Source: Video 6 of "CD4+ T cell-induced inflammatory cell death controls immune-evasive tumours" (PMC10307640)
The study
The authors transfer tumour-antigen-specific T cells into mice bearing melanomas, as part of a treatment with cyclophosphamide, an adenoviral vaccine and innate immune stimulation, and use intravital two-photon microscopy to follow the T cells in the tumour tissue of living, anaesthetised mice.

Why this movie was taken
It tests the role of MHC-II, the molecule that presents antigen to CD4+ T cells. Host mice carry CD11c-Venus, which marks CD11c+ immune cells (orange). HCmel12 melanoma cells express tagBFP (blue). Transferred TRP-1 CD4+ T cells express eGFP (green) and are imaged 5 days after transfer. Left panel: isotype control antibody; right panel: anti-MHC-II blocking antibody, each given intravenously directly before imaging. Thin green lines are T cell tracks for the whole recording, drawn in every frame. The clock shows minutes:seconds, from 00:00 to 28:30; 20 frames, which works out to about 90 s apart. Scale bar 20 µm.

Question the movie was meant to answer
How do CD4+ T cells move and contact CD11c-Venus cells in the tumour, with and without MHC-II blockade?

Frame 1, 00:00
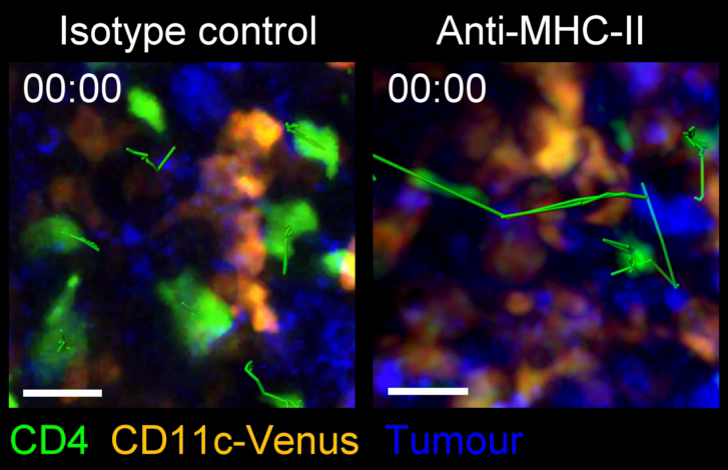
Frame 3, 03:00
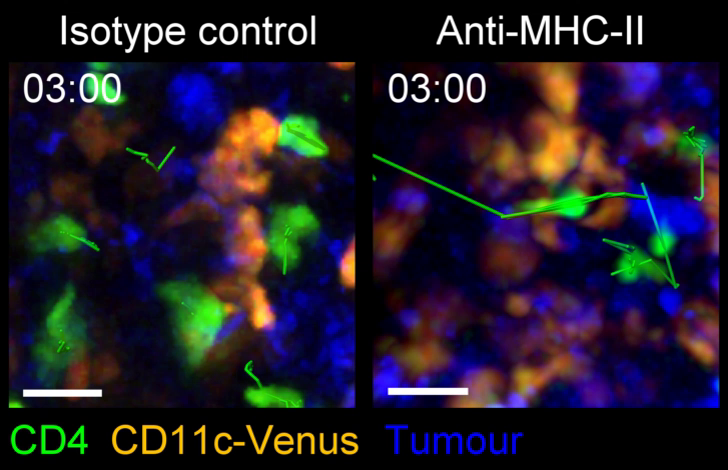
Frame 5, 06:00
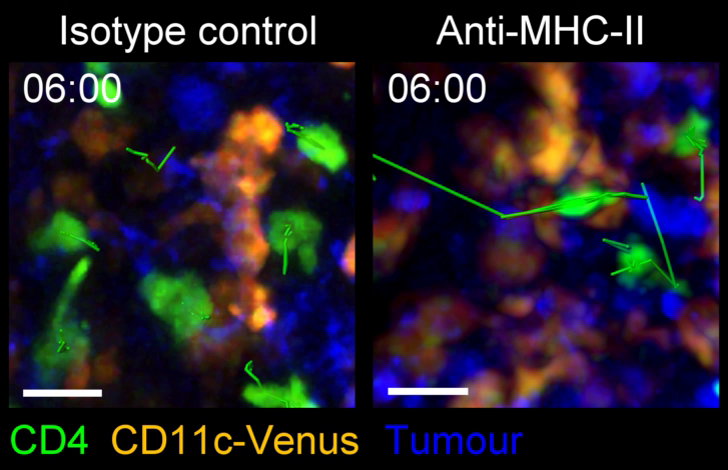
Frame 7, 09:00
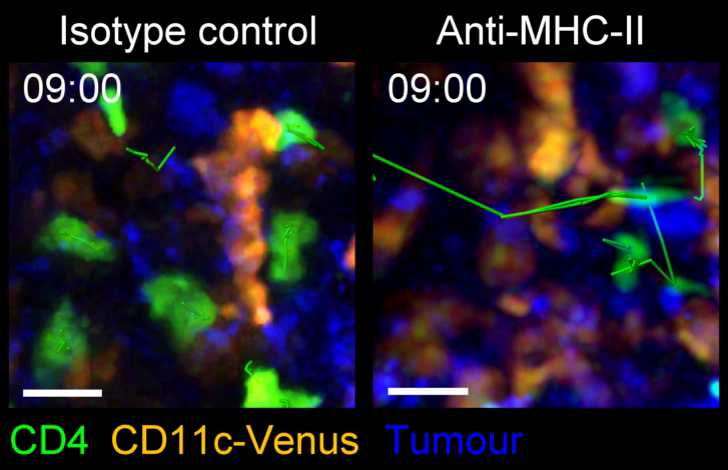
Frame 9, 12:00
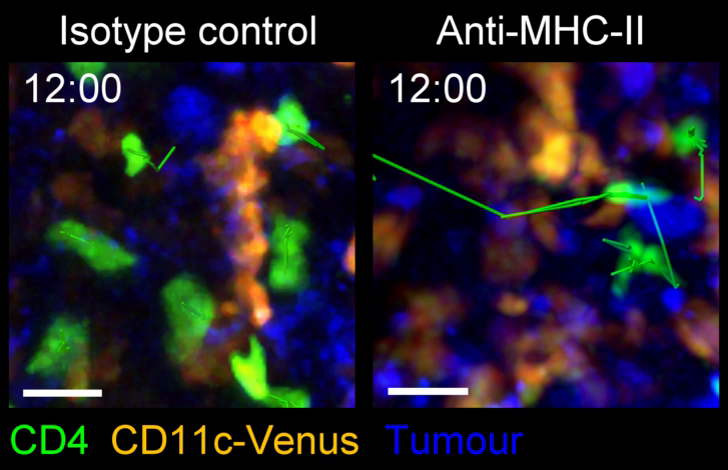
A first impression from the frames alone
The fast T cell retraces its outward path, with similar shapes and dimming at the same places. Frames: the cell is dim and stretched on the outer segment at both 00:00 and 16:30, compact and blue-tinged at the same bend at both 01:30 and 15:00, and spindle-shaped on the middle segment going both ways. It gains speed on the way back. Inference: shape and apparent depth seem to be set by place, not by direction. That suggests a fixed corridor with a tight corner, such as a matrix gap, collagen fibre, perivascular sleeve or vessel lumen. A soluble gradient alone would not readily give a reversed path with matching shapes. If so, blocking MHC-II may reveal tissue-guided shuttling more than random search.

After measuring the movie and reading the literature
One fast T cell retraces its route
In a mouse melanoma given an MHC-II-blocking antibody, one fast CD4+ T cell (1 cell, 1 round trip) returned along nearly the same bent route within 16.5 minutes, but its blue look at the bend is background tissue, and one cell cannot show a fixed corridor or an effect of the blockade.

Limits first. This is 1 cell making 1 round trip. The tests that a corridor needs (collagen or vessel signal, 3D positions, path overlap in many blockade cells) cannot be run on these data, and a simulated random walk was not run. The wider search found no clear excess: strict and loose linking gave 0 of 5 and 0 of 7 movers in Video 1, 0 of 17 and 2 of 48 in Video 3, 2 of 71 and 36 of 225 in Video 4, none above its shuffled 95th percentile. In the Trp1-KO panel of Video 5, 0 of 2 movers retrace a long route.

What is seen: in the blockade panel one eGFP+ CD4+ T cell enters from the left, turns at a bend, slows among CD11c-Venus cells, stops beside a large blue tumour cell and leaves the way it came. On the outer leg the sideways offset is about 1 µm; elsewhere compared positions differ by 1.6-5.0 µm. Neighbouring cells differ between paired frames, so this is not repeated footage. Identity across frames 1-2 and 11-12 is inferred, and the drawn track shows only one outer line.

Two parts of the description change. The cell is not blue-tinged: the bend carries static blue at 91-142 in all 20 frames, and blue inside the cell does not exceed what remains after it leaves (68 versus 82; 87 versus 86). The dim, stretched look on the outer leg is reproducible (green gain 69 and 61 versus 97-117), but it falls on fast legs, 10.7 and 16.8 µm/min. Stacks span 48-60 µm and repeat every 60-90 s, so smear or depth may cause it.

Shape tends to match place: the correct pairing ranks 1st of 24, although same-place and different-place overlaps share a range. This suits a path of least resistance, my leading inference at about 45%, but a chance reversal stays close at about 35%. Fibre, gap, sleeve and lumen cannot be told apart. Any link to MHC-II is untested.

The source paper prints this cell and its return in Fig. 2l without remark in the passages read; Fig. 2k plots arrest, speed and contact. By eye the '+18.0' row matches movie frame 12, 15 min after frame 2. The nearest paper opened, PMC5647329, reports intermittent, vessel-guided T cell motion; T cell direction changes and shape adaptation in collagen are also known. What remains is a single in vivo example of a known kind.

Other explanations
(a) Ordinary reversal of a persistent random walk with chance overlap, no corridor: about 35%. For: n = 1, picked because it stood out; coarse sampling; other movies give no clear excess over shuffled steps. Against: the bend is retraced with small sideways offset. A persistent-random-walk simulation, and a step shuffle of the target cell itself, were not run. (b) Vessel, lymphatic or perivascular lumen: about 10%. For: straight, dark outer leg and elongated cell. Against: pauses and a compact cell at the bend. No vessel dye, so untestable. (c) Different cells on the two legs: about 5%. f2-f11 read as one cell; f1 and f12 involve 16 and 25 µm jumps, with no competing cell seen. (d) The cell following a channel it opened itself: about 5%, untestable. For the dim, stretched look only: smear during z-stack acquisition (60-90 s interval, 48-60 µm range), not excluded. For the blue: static background, settled.

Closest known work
Nearest opened: PMC5647329: effector CD8 T cells in inflamed lung switch between confined and near-straight motion guided by vasculature; it states that T cells in brain, skin and tumours follow matrix fibres and vessels. Same: intermittent, structure-guided motion. Differs: lung, labelled vessels; passages read do not describe one cell retracing its route. PMC2276041 (opened): T cells in 3D collagen show rapid directional oscillations, adapt shape to pre-existing gaps and follow fibres; in vitro. PMC6440485 (opened): CD4+ T cells patrol inside initial lymphatic capillaries; labelled vessels, ear skin. PMC5063845 (opened): review citing paths of least resistance and matrix-directed T cell migration in lung tumour slices. Abstract only: PMC7237890 (spleen perivascular paths, unidirectional), PMC7387409 (T cell motility in melanoma). PMC2696229: not available, not read. Left as new: only one in vivo example (1 cell) of a full retrace under MHC-II blockade; no new mechanism.

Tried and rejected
Repeated or reversed frames: rejected. Blue tint as cell state, depth cue or uptake: rejected, static background. Two cells: unlikely. Retrace search with the target cell as positive control (found: 37.9 µm excursion, 1.5 µm maximum offset), over tracks ranging more than 20 µm. Video 1: 0 of 5 (12 µm linking) and 0 of 7 (20 µm), null 0. Video 3: 0 of 17 (null 0) and 2 of 48 (null mean 3.6, p95 7). Video 4: 2 of 71 (null 0.8, p95 2) and 36 of 225 (null 30.4, p95 36.6). No count exceeds its null p95. The negative is weak: 20 µm linking confuses neighbours in crowded movies, 12 µm linking breaks steps as fast as this cell's, and the positive control used hand-seeded positions rather than the automatic linking. Not run: persistent-random-walk simulation; SHG, vessel and 3D tests (no data).

